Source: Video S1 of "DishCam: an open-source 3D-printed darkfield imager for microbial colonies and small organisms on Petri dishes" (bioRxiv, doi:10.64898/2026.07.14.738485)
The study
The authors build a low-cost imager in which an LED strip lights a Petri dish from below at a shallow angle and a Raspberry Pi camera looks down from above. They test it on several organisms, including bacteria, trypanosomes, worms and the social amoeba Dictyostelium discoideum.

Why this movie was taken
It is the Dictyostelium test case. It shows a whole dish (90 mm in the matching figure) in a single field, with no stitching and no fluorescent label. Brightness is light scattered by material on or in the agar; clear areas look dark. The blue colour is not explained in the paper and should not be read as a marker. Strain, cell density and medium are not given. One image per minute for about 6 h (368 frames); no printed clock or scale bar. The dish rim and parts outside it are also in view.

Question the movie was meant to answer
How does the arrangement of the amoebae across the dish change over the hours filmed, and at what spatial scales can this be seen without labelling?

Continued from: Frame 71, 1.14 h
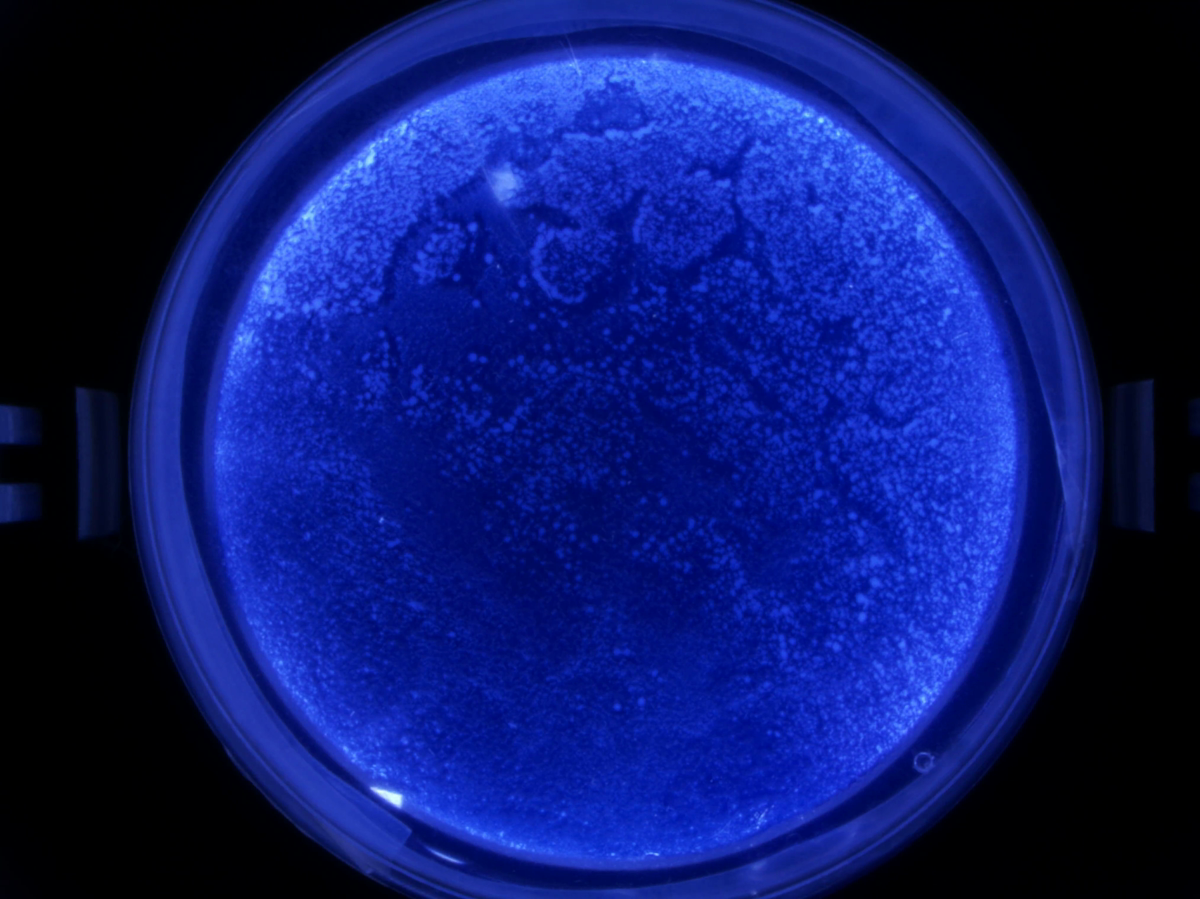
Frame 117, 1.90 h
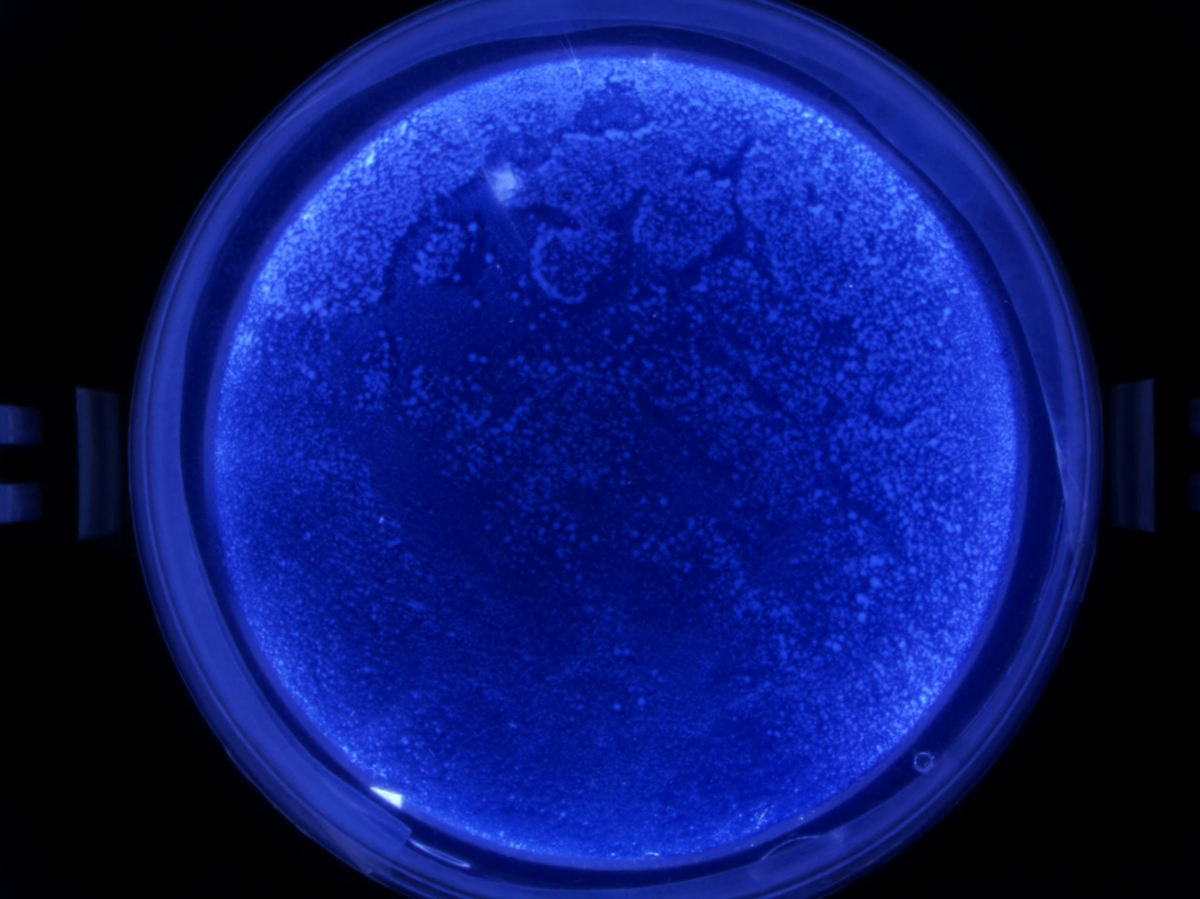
The amoebae are now very probably relaying cAMP across much of the dish, although they have not begun to gather. Repeated bands of altered scattering sweep through the layer, strongest in the crowded zone near the rim, at roughly 0.4 to 0.6 mm per minute and some 6 mm apart. That is about fifty times faster than crawling (from other work), so a signal is passing between cells rather than cells travelling. Bands spread from many places and meet, as expected of competing signalling centres. Near the rim the interval between them shortens from about 13 to about 11 minutes; in other work the period of such light-scattering waves also falls as aggregation proceeds (PMC6478855). The middle carries weaker bands with a longer interval, so cells there are probably less advanced or sparser. cAMP itself is not imaged.

The bands change brightness by only about half a per cent, so they are easily missed in single frames. They modulate the bright spots proportionally more than the gaps, even in the middle of the dish, which favours the spots being patches of amoebae over droplets. The spots nevertheless fade slowly in place, perhaps because cells loosen from them. The ring-like groups and rim mosaic keep their outlines, and no streams or mounds appear.

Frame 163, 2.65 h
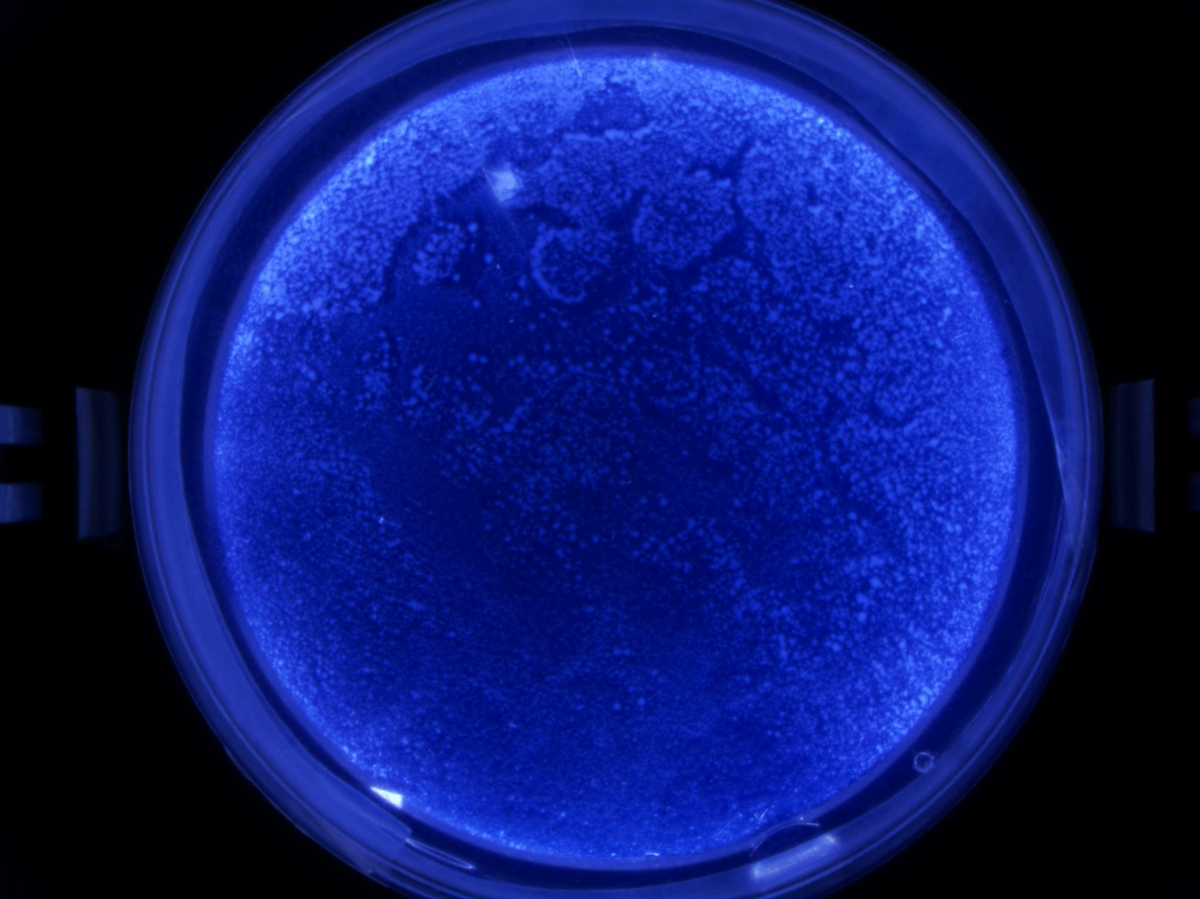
The amoebae are signalling faster while still showing no visible gathering. Near the rim, the interval between the travelling bands shortens from about 10 to about 7.5 minutes. Their speed stays near 0.5 to 0.6 mm per minute, so successive bands draw closer, from nearly 6 to about 4 mm apart. In other work, rotating spiral waves come to dominate, raise the wave frequency and so promote collective migration (PMC10027319); something similar is probable here, but I cannot resolve spirals. The middle and the opposite rim carry the same rhythm with a longer interval at any given time. Because timing does not depend on brightness, this lag is better evidence than glare that the crowded zone is developmentally ahead.

The bands also become fainter, perhaps because each wave leaves less time for cells to relax and change shape together.

The spots, ring-like groups and clear gaps keep their places, with no streams or mounds, and many spots toward the middle become slightly dimmer. Cells that chase each wave and then wander would make little net progress, which would explain vigorous signalling without visible gathering.

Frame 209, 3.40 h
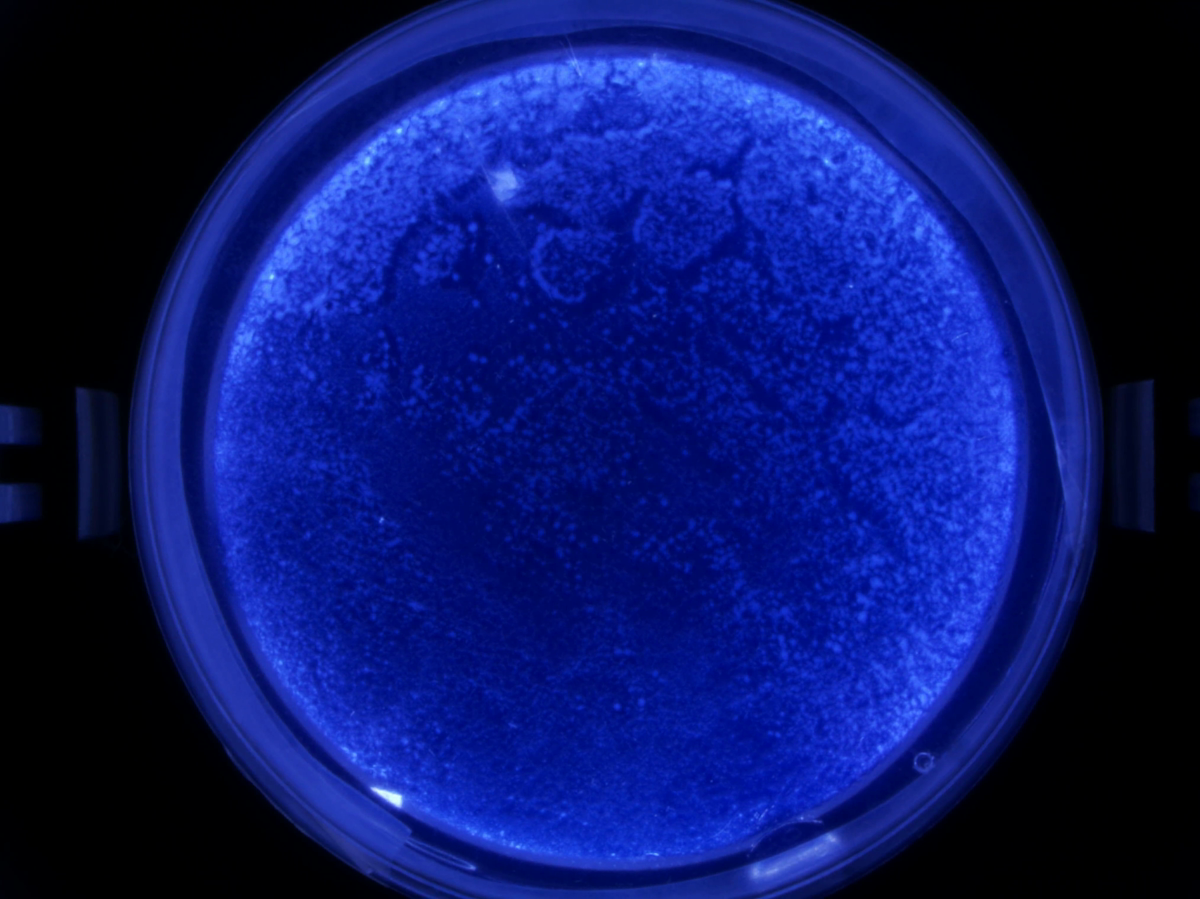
The amoebae are beginning to rearrange, after nearly two hours of travelling signals. From about 3.0 h, narrow dark lines and small dark holes open in the crowded layer near the rim and become clearer by 3.4 h, breaking it into coarser, millimetre-scale pieces. A few bright points near the rim also sharpen. Cells crawling toward cAMP at about 10 µm per minute (from other work) could cover roughly 0.45 mm in this interval, enough to open narrow gaps as neighbours draw together. Drying could also open gaps, and I see no inward flow, but gaps that start where the bands were strongest make early aggregation the better explanation.

The bands still cross the layer, but their interval has levelled off at about 7 to 7.5 minutes and they grow fainter near the rim. The shortening of the interval thus comes before the first gaps, as expected if frequent cAMP pulses help turn brief chasing into net movement. Fading may mean less synchronous shape change, or a layer too broken to show it.

The spots and ring-like groups further in keep their places and fade slightly. If the new gaps are made by aggregating cells, they should extend into converging, branching streams over the next hour.

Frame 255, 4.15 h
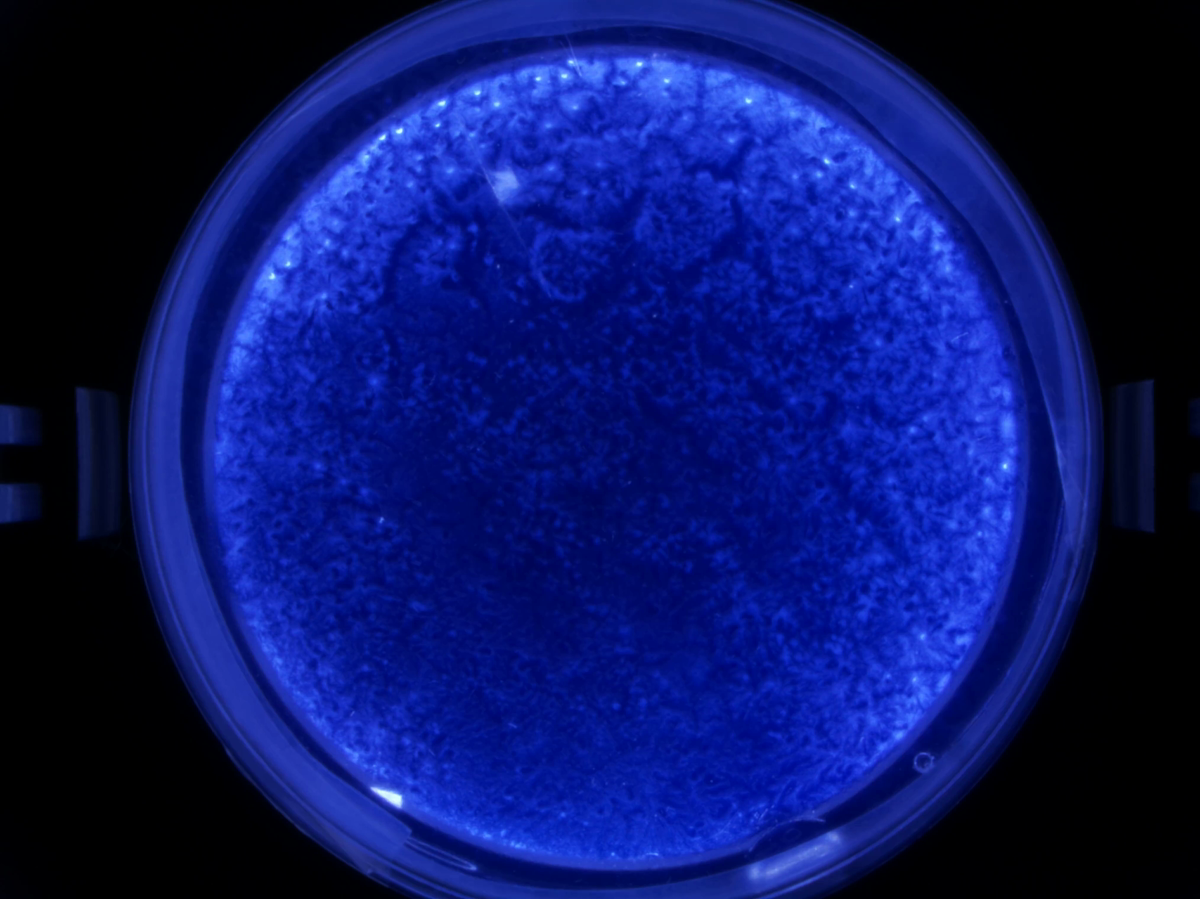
The amoebae are now very probably aggregating, meeting the test I set at 3.40 h. Near the rim, bright points multiply from about 3.7 h and by 4.15 h sit roughly 2 to 4 mm apart, many surrounded by fine threads and dark gaps that seem to radiate from them. Merging droplets or drying would not readily make this centred pattern. The points are probably early mounds and the threads streams of cells drawn in by relayed cAMP, leaving cleared ground between.

Aggregation leads where the layer is densest, which is also where the travelling bands appeared first and kept the shortest interval. Threadlike texture then spreads along the sides and toward the opposite rim, most obviously after 4.0 h, while the middle and the opposite rim have few bright centres. Crowded cells probably reach the threshold for cAMP relay sooner; in modelling work, signalling centres arise spontaneously where cells are denser (PMC6408547).

The widespread rhythm fades below detection by about 3.6 h, as centres begin to form. Cells may still be signalling, but streams break up the even layer in which the bands showed.

Many rounded spots and ring outlines also fray into threads, further evidence that they are patches of cells rather than droplets.

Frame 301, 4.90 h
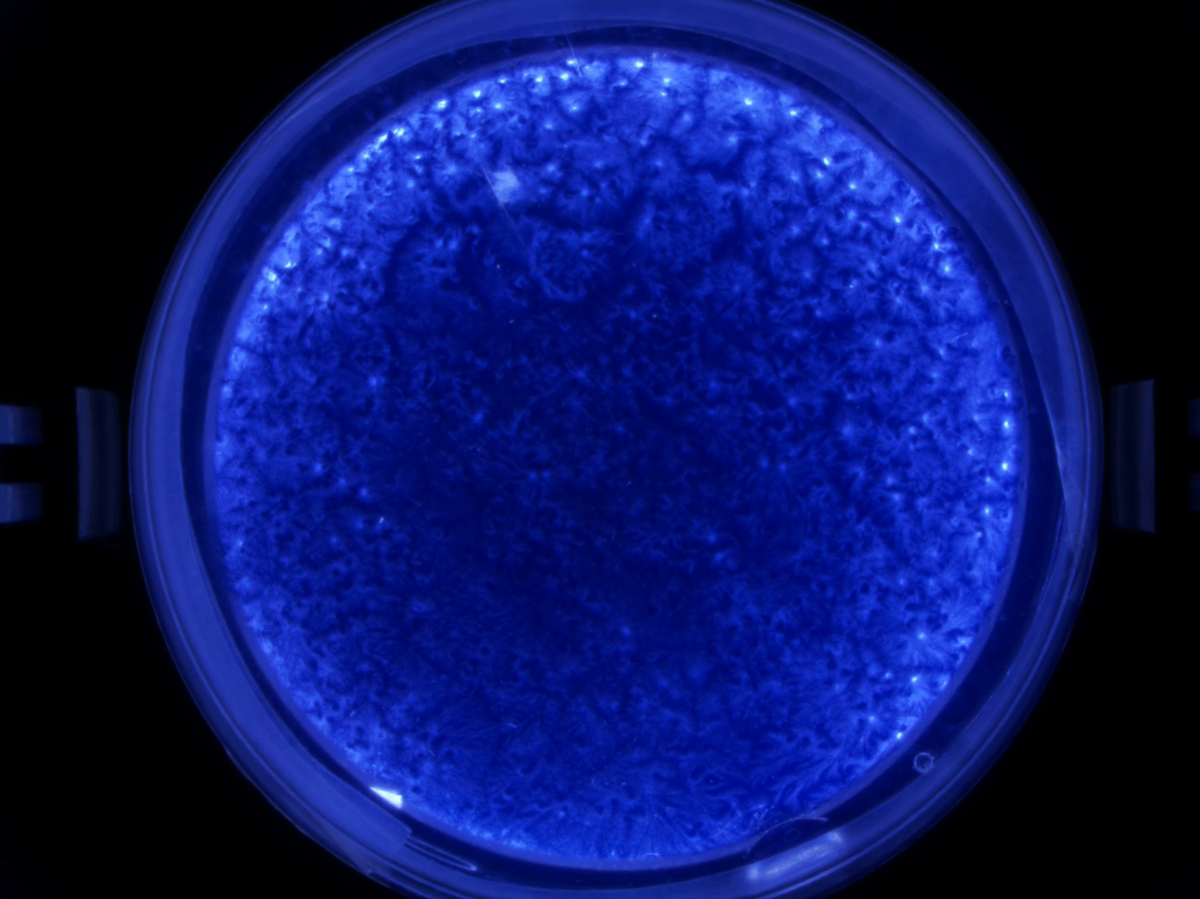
The amoebae continue to aggregate, and organised streaming now reaches most of the dish. Established centres near the rim hold their positions and many brighten, as expected if cells are piling into mounds. New centres appear among them and along the sides, some with threads converging in star-like patterns, while the dark gaps between threads widen as cells probably leave that ground. The rim opposite the first centres lags: it forms fans of threads but hardly any bright mounds, although it is lit from the edge too. The change is gradual, with no sudden collapse.

The middle follows later: its haze resolves into short threads and a few faint centres. Sparser cells there probably relay cAMP less effectively, though weaker lighting may exaggerate the lag.

With centres 2 to 4 mm apart, cells at a territory's edge must travel 1 to 2 mm. At 10 µm per minute (from other work) that takes roughly two to three hours, so extended streams are expected still. I find no dish-wide rhythm now, but in one small patch beside the rim faint bands still move inward at about 0.3 mm per minute, probably local cAMP waves within a territory. The ring outlines keep breaking into threads. I see no slugs or fruiting bodies.

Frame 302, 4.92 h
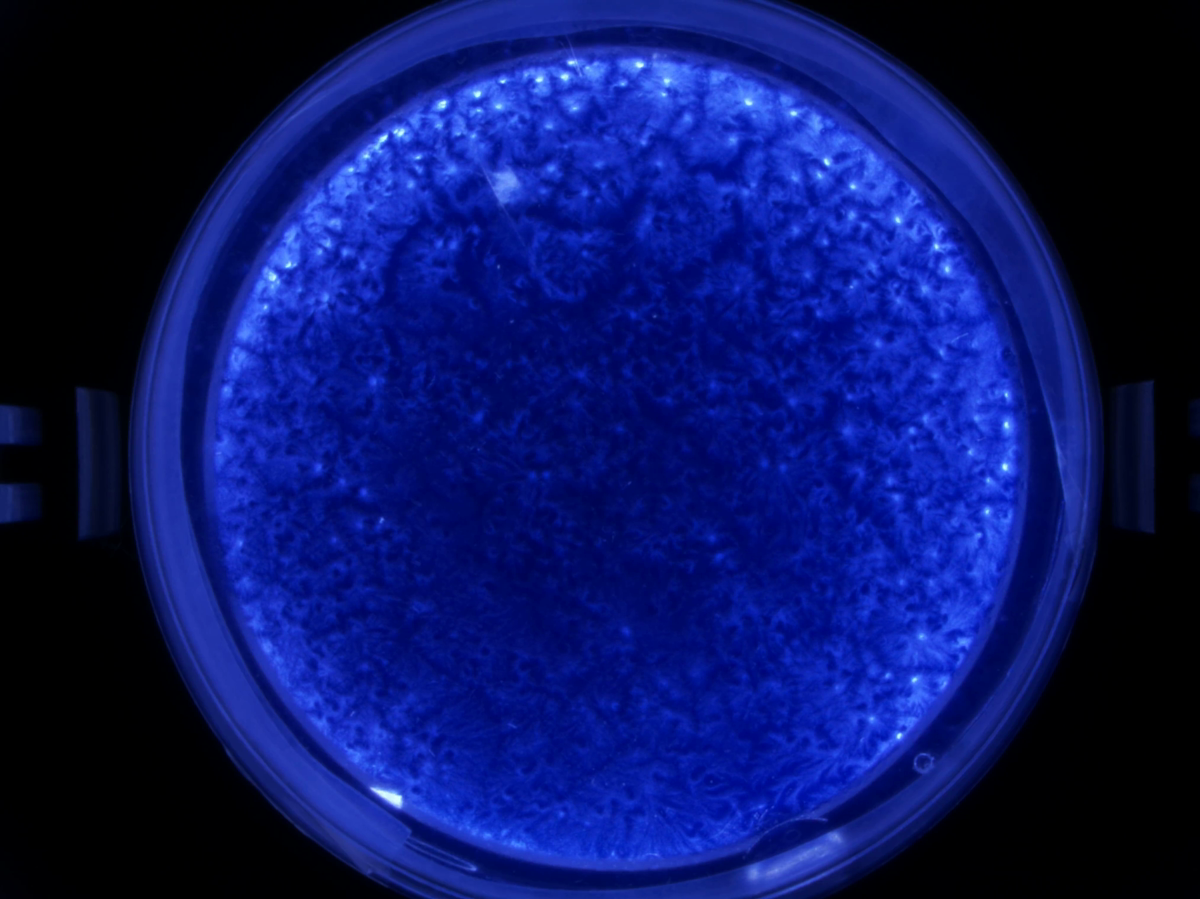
The amoebae show no detectable rearrangement in this minute. The presumed mounds near the rim, the threads converging on them and the cleared gaps between all keep their places, and the middle still has only short threads and a few faint centres.

This is what gradual streaming predicts. At about 10 µm per minute (from other work), a cell would advance only about its own length, far too little to see here, and cells moving along an established stream replace one another, so its outline can hold still while traffic continues. The persistence also shows that the threads are stable structures rather than frame-to-frame flicker, which supports the stream reading without proving that cells are flowing inward. A cAMP wave at the speed of the earlier bands would travel about 0.5 mm in a minute, but I see no displaced band. A single minute could not show a rhythm, and with the layer already broken into threads any such band would be hard to pick out, so this does not mean signalling has stopped.

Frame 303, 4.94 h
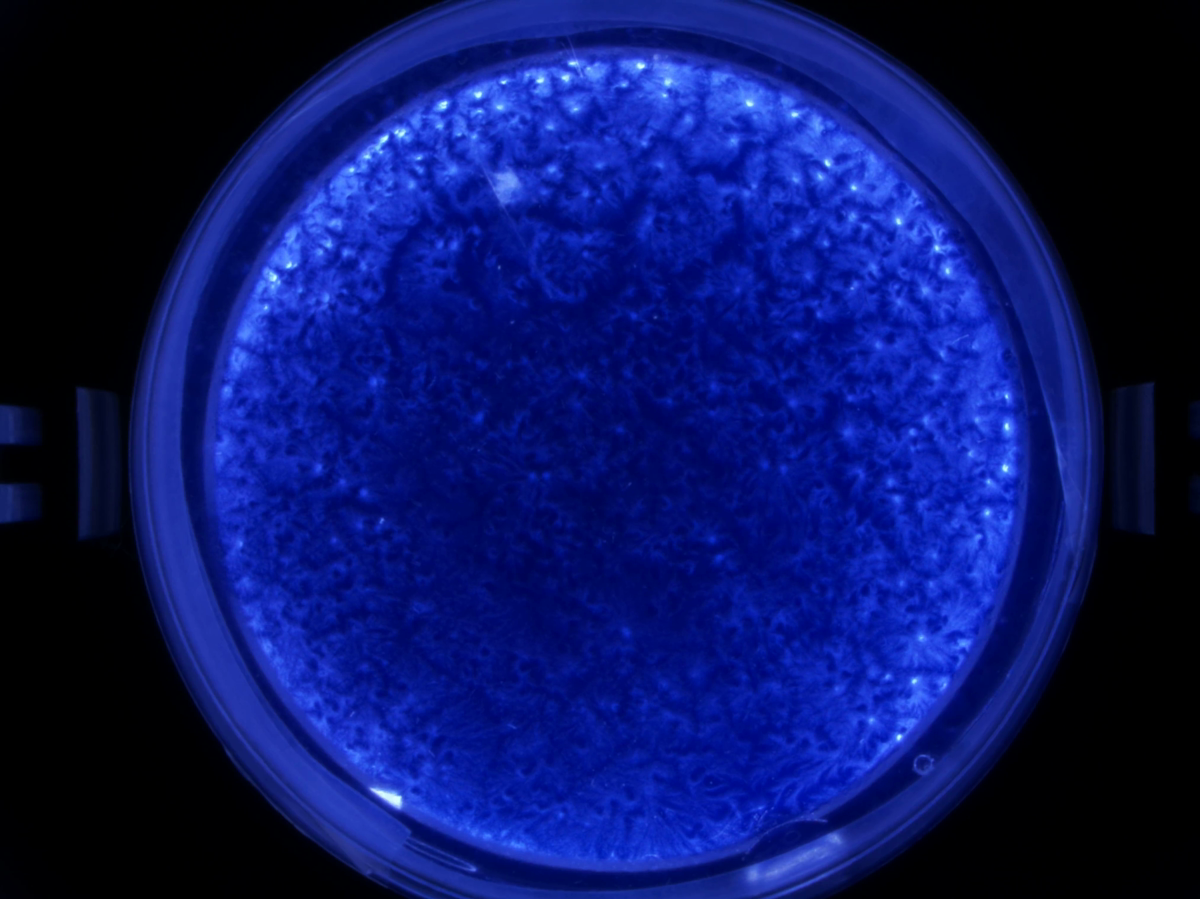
The amoebae again show no detectable rearrangement in this minute. The presumed mounds near the rim, the threads around them and the cleared gaps keep the same arrangement, and no centre appears, splits or merges. The middle of the dish still has only short threads and a few faint centres. The layer, dish wall and part of the holder turn very slightly together, by a little over 0.1 mm on one side of the dish and hardly at all on the other. An amoeba would need roughly ten minutes to crawl that far at the rate assumed earlier, so this is mechanical and not streaming.

The unchanged pattern fits slow, continuing aggregation, because cells could flow along a stream without altering its outline, but it would also fit a brief pause. One minute cannot separate these. The earlier travelling bands make cAMP relay the likely guide for these streams, although no band is discernible in this step. Better evidence of inward flow would be mounds brightening while their threads thin over the next half hour or more.

